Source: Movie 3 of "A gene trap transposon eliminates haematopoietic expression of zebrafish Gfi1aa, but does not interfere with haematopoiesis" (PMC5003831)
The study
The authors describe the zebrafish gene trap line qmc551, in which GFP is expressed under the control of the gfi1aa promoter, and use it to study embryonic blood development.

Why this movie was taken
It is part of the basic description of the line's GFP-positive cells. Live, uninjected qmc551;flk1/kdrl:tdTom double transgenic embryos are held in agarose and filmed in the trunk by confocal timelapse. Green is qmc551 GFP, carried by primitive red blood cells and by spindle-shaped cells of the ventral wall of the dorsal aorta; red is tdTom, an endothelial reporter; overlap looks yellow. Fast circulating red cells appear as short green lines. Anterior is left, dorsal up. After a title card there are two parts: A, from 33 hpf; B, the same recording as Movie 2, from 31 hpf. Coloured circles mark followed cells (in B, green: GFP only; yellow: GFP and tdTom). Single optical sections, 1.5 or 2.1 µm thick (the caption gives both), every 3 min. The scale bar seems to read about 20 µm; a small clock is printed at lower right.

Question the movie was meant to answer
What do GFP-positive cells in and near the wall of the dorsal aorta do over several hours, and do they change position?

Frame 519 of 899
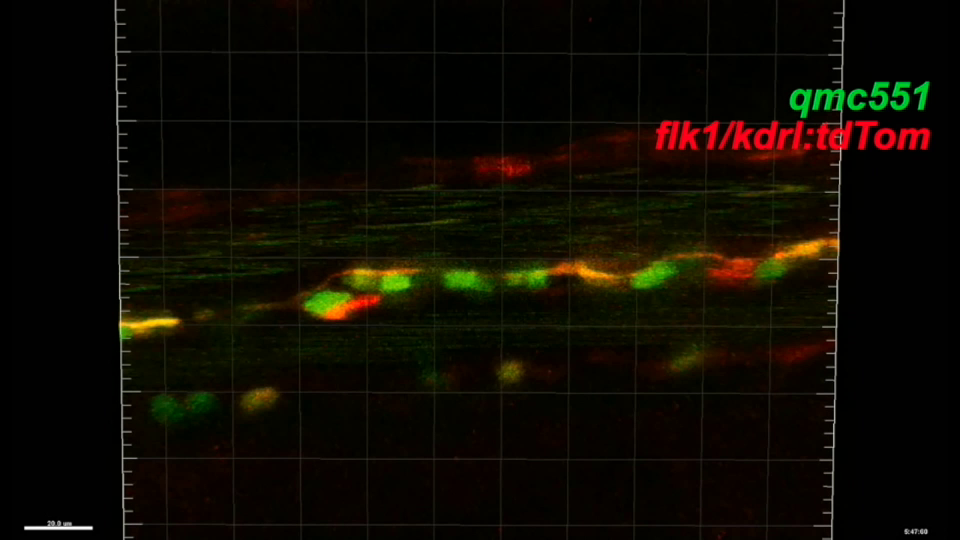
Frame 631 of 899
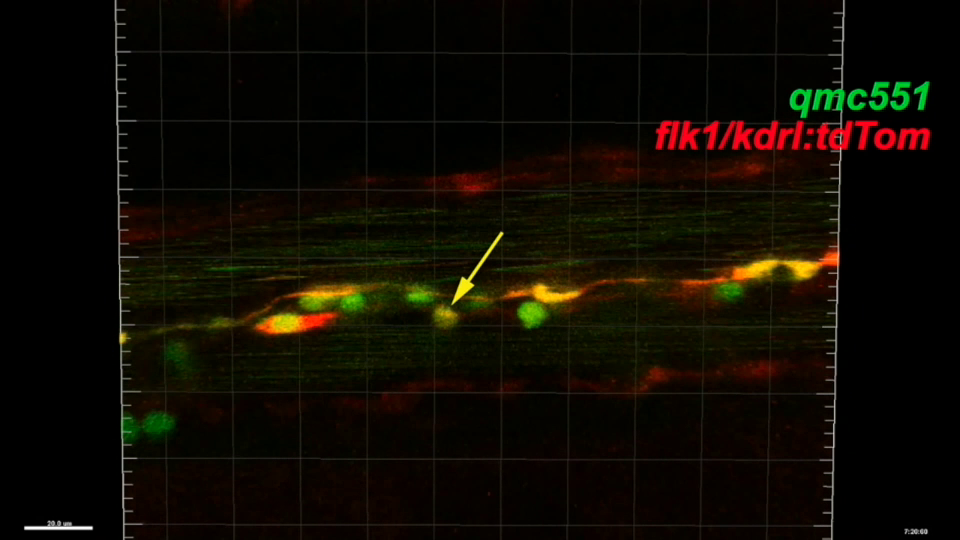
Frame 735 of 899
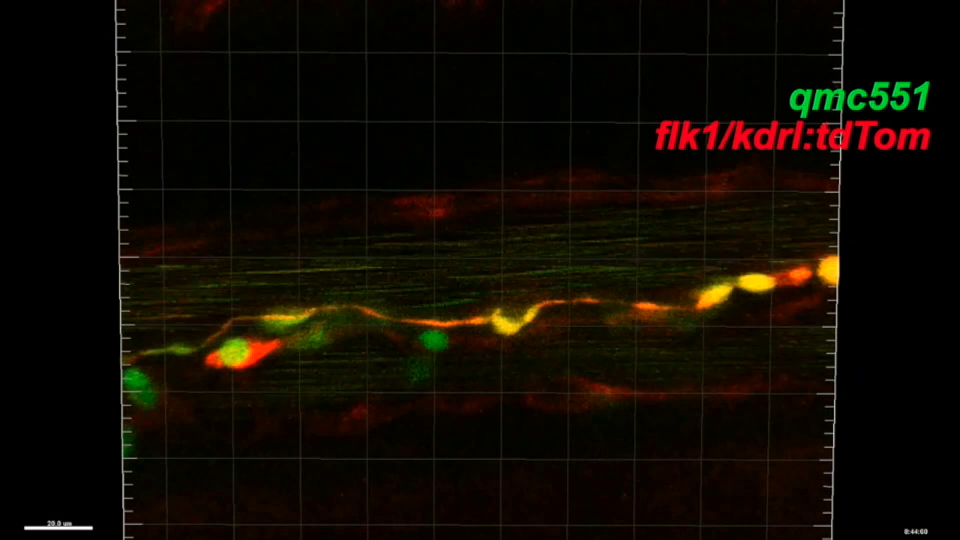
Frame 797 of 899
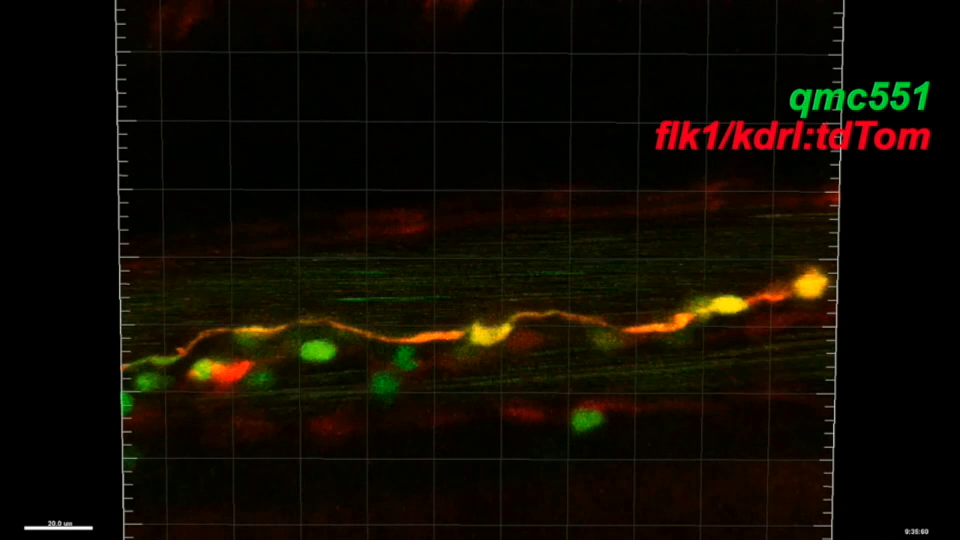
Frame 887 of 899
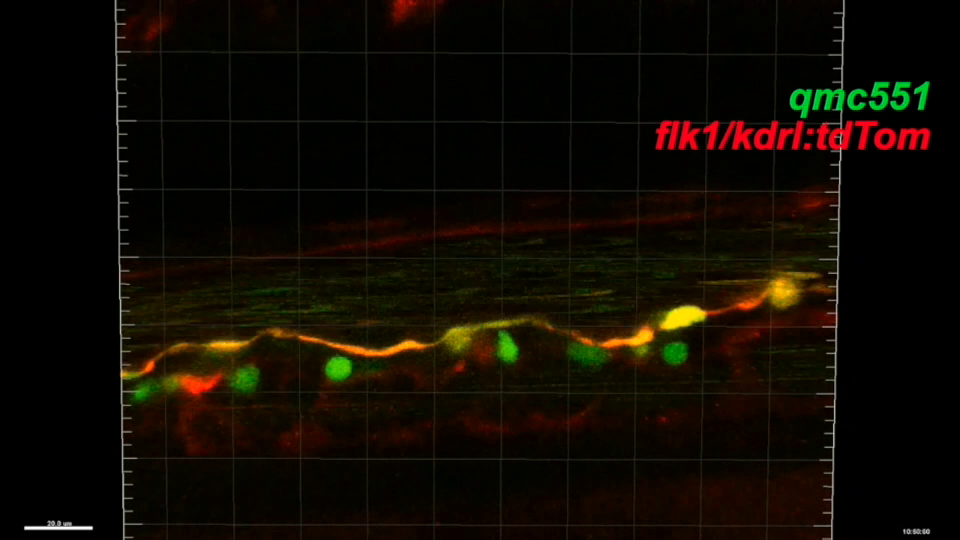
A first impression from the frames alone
A GFP-rich cell seems to be enclosed by a tdTomato-rich cell for hours and then to leave it. The GFP ball first abuts the tdTomato-rich body (519). It then lies inside its outline with overlapping signal (561-735), moves to the headward end (786-797), and separates as GFP-only profiles while the tdTomato body stays behind almost without GFP (811-861). The notes settle for two touching cells, but this sequence looks like wrapping followed by release. Endothelial cells are known to wrap blood stem cells in the later caudal niche; similar holding beside the aorta is my inference. Engulfment with escape, or unequal separation of one double-positive cell, also fits. A slow change in z overlap is the main mundane explanation.

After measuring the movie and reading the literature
Vessel-type cell seats blood cell; release not shown
Just under the main artery of one zebrafish embryo, one green blood-type cell stays for about four hours against or partly inside the outline of one red, probably vein-wall cell, but a single thin optical slice cannot show true wrapping, the supposed release is not seen, and the same paper already describes blood cells held in pockets of vein-wall cells.

One blood-type cell, one vessel-type cell, one embryo: that is the sample. The tests that would prove wrapping, namely full-depth stacks and membrane labels, cannot be run on this single-section movie, and the ring of red is never complete (0 of 102 time points).

What is seen is still definite. Just below the floor of the dorsal aorta, at about 37 to 41 hpf, a round GFP-bright cell sits against and then within the outline of an elongated tdTom-rich cell with almost no GFP. The association lasts about four hours on the printed clock. Red is brighter on both sides of the ball than in its core at 51 of 83 time points between frames 523 and 822, and at 30 of 32 between 621 and 735. Core red falls from about 221 to 150 while GFP ends near 200. Two separable cells, one partly cupping the other, fit this best.

The evidence against is real. The dip is present at only 6 of 11 points in 736-775, where the ring score is highest. A comparably long ring run occurs in 1 of 36 other GFP tracks in the same recording and 0 of 22 in part A. In Movie 6A, 1 of 20 tracks has one, and that cell is merely seated on a red cell. The score therefore cannot tell a cup from a seat, and I lowered partial cupping to 55%.

Release is not supported. The GFP-only cell said to separate is beside the ball by 767-771, and the two are seen together to about 821. The ball then dims in place as red fills the spot, and a dim yellow-green profile is again present at 863 and 877-885. Movement in depth is the simplest account.

The red cell later sends a process towards the vein, which suits venous endothelium. The ball could be a primitive red-cell progenitor or a recently emerged stem or progenitor cell. Both identities are inferred, and cause and function are untested.

The paper already contains this kind of event. Movie 4's caption describes cells trapped in a venous endothelial pocket under the aorta, later leaving. Fig. 3F and Movie 6A show holding in the caudal tissue. Fig. 1R includes this very ball and red tail without comment. The Fig. S2 image could not be opened. Pockets around blood stem cells are shown by electron microscopy in larval kidney (PMC9391045). What remains is one earlier, unannotated example: a modest addition.

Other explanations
1. Two touching cells with changing z overlap, no wrapping (about 35%). For: sudden red rise 519-523, red refilling as GFP dims at 823-850, and the seated 6A cell that scores like a cup. Against: red on both sides in 30 of 32 points at 621-735.
2. Engulfment, then escape (about 5%). Against: size and brightness persist for hours, no fragments seen. No marker tests it. Macrophage contacts with HSPCs in the CHT last up to 45 min (PMC9524573), at another site and stage.
3. One double-positive cell dividing contents unequally, or GFP-bright nucleus (about 5%). Against: tail has almost no GFP while other double-positive cells show both labels in thin processes; core red is only 104 at 519; no division seen.
4. The headward GFP-only cell is the released ball (a separate question, under 10%). Against: both visible together at about 771-821. A second hidden cell leaving the same place is not excluded.

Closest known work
PMC5003831 (source, opened) is nearest: Movie 4, blood cells in a venous endothelial pocket under the aorta from 48 hpf, then leaving; same site and like geometry. Left as new: one unannotated example about 7-11 h younger, other reporters, no release shown. Fig. 3F/Movie 6A: same reporters, caudal niche.
PMC9391045 (opened): single HSPCs in pockets of five endothelial cells in 5 dpf kidney niche, shown by serial EM; cites Tamplin 2015 for the CHT. Differs in site, age and proof.
PMC9524573 (opened): macrophage contact, grooming and engulfment of HSPCs in the CHT; other partner, shorter contacts.
PMC9391035 (abstract only): commentary on the EM paper.
Searches 18, 19, 22, 23, 26-28, 30 found no report of this at 37-42 hpf; Tamplin 2015 itself was not opened.

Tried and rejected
Ring score as proof of enclosure: rejected, since its longest 6A run is a cell seated on a red cell and some control cell-frames in part B reach 7-8 of 12. Core red/green ratio as identity: rejected, red is near the display limit and the section may include cell above or below. Following the ball to the headward GFP-only profile: rejected, both coexist. Movie 2 as replicate: rejected. Movie 5 as negative control: rejected, no suitable held cell and other reporters.

